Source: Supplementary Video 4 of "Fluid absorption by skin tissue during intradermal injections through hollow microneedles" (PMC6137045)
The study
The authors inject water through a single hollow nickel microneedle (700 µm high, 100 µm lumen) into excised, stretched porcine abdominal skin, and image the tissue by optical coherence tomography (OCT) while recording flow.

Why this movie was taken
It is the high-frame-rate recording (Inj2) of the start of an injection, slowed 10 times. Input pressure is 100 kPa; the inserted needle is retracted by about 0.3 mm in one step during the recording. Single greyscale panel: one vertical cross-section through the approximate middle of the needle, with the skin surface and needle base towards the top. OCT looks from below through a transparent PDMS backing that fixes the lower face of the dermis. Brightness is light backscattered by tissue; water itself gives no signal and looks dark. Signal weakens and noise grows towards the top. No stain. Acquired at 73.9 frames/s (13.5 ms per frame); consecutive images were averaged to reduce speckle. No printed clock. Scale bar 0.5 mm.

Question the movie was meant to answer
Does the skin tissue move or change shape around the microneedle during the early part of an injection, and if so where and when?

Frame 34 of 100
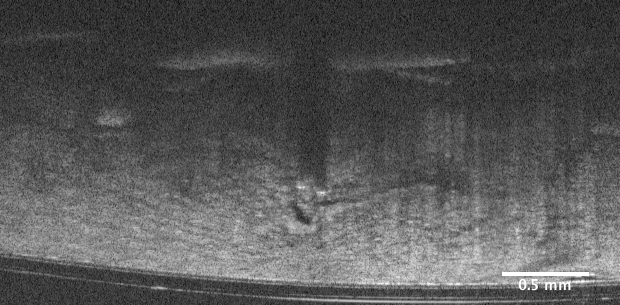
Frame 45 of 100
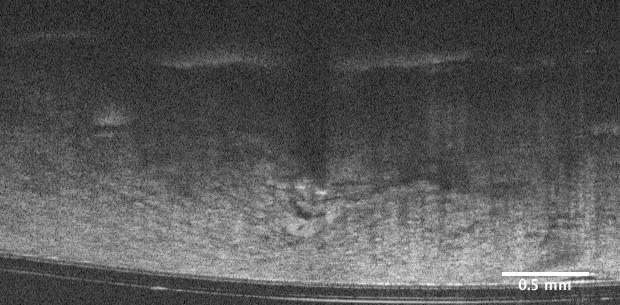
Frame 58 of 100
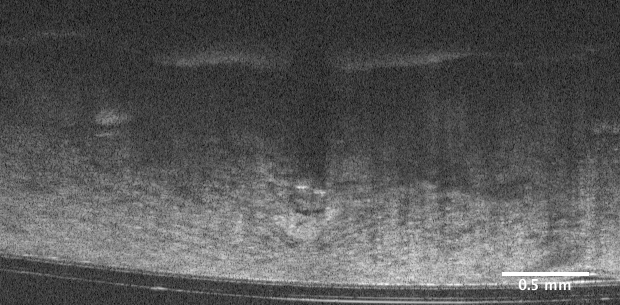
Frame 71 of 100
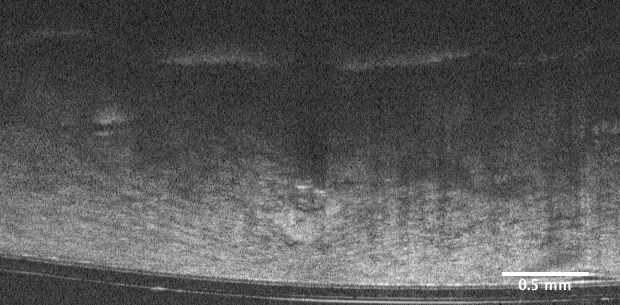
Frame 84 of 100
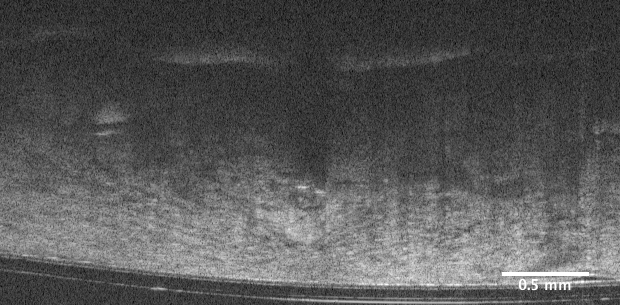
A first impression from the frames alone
A bright zone of matrix grows out from the pocket floor into dermis that stays in place. Seen: a thin bright rim under the pocket from about frame 29 thickens into a V-shaped wedge. Its lower edge spreads deeper while the surrounding dermis hardly moves, and the pocket above rises and closes. Growth is nearly over by about frame 80-84. Known: water gives no OCT signal, so simple filling should darken the tissue; soaking can nevertheless raise reflectance from pig dermis (PMC9553522, cited in the notes, with much longer soaking). Inference: this may be a front of water uptake that separates fibrils and increases their scattering, so absorption would show as brightening, not darkening. The expanding matrix would also squeeze its own supply pocket shut. Release of needle compression, or fibres packed by pressure, could brighten the same place.

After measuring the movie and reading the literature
Injected skin brightens where a swelling front passes
In one injection of water into pig skin, tissue under the needle swelled along an advancing front and reflected more infrared light once the front had passed, although water itself looks black; a second injection showed brightening in patches but no clean front.

Two limits come first. No dry-retraction, dyed or index-matched greyscale movie exists, so the cause of the brightening is untested. And the one independent injection that could be checked did not show the same clean front.

In the main injection the observation is real and large. Once the needle is pulled back, a bright wedge grows from the floor of the dark pocket under the tip. Its core gains 51 grey levels between frames 22-25 and 95-100, while 54 boxes elsewhere change by 0.5 ± 3.4 and deeper tissue does not change. It ends 27 levels brighter than the same place before retraction.

It spreads as a front. Rows 232 to 242 reach half their rise at frames 28, 38, 45, 52, 62 and 69, and none of ten rows below rises by 10 levels. Streaks below the edge sink about 2 px before being overtaken; streaks above arise at the edge, climb and spread apart. Window tracking allows about 5 px of settling just under the edge, and dense flow suggested 6-8 px, which I distrust. Growth is not over by frame 84: the edge continues to about row 251, some 2.8 s after retraction.

What passes is swelling. The bright edge lies within a few pixels of the authors' deforming V band, where their strain is positive. Packing of fibres fits poorly. So does simple release of compression, because retraction first darkens the site. Fibre reorientation remains possible.

The best reading is that water parts the collagen network and the wetter matrix scatters more. That water causes it is inferred. That swelling squeezes the pocket shut is not shown; in the other injection a slit stays open.

In that second injection, tissue near the pocket brightens by 16 levels on average against 4 ± 9 elsewhere, but only 2 of 10 boxes stand clear of the scatter and the order by depth is lost, although its swelling V is strong. Those images are filtered and brightness-adjusted. So the front claim stands at 1 of 2 injections.

The paper reports the expansion front as strain and correlation and does not mention brightening in the parts I read. Nearest known is OCT of water-soaked skin, where backscatter rises over minutes (PMC3673069). What is left as new is a fast, local, pressure-driven version in a single injection. Decisive tests are dry retraction and the authors' sugar-solution injection viewed in greyscale.

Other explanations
(1) Release of needle compression alone: 13%. Against: retraction at once darkens the site (138.8 to 115.9) and tissue below (152.1 to 134.3, then about 144); brightening follows later, row by row, to above the pre-retraction value. For: no dry control; the needle had compressed this tissue (supplement p. 11); slow re-imbibition would still be water uptake.
(2) Reorientation of fibre bundles across the beam, with no hydration effect: 12%. Not excluded; it could explain why Inj1 is patchy.
(3) Fibres packed by pressure: 5%. Against: streaks diverge, strain is positive in the V. For: Inj1 shows negative strain inside the V just under the tip (Fig. S8).
(4) Cored debris or gas from the needle: 3%. Streaks start at the front and move toward the needle; water was degassed.
(5) Imaging artefact: 2%. Display gain would move reference boxes; weaker attenuation would brighten deep tissue, which is flat. Frame averaging affects only moving speckle, yet the change lasts.

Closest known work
Nearest: PMC3673069 (opened, passages): 1310 nm OCT of a fingertip soaked in water; backscatter and attenuation rise over 30 min. Same sign and waveband; no injection, front or strain.
PMC6137045 (opened): same movie and front as strain and correlation; brightness not reported.
PMC9553522 (opened, passages): pig skin in distilled water 1 h, reflectance 0.8 to 0.9, attributed to collagen swelling and fibril spacing; bulk polarised-light reflectance.
PMC3151501 (opened, passages): compression expels water from pig skin and is proposed to lower scattering; the converse.
Left as new: a sub-second, pressure-driven brightening that follows the swelling front in dermis, in one injection. Searches 29, 35, 36, 39 showed no title or abstract describing it.

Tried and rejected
Dense optical flow collapsed most of the wedge onto rows 231-233 at frame 24; rejected as locking to the edge, since fixed rows brighten in order and streaks are overtaken at successive depths. Edge detection in x 286-300 and late in the long movie jumps between features, so only x 300-316 up to file frame 489 is used. My earlier statement that Inj1 simply repeats the effect rested on a few hand-placed regions; box statistics weakened it and the depth-order test failed. In that test far columns also rose at a few rows (up to +31 at x 900-930), so single Inj1 rows are not evidence.

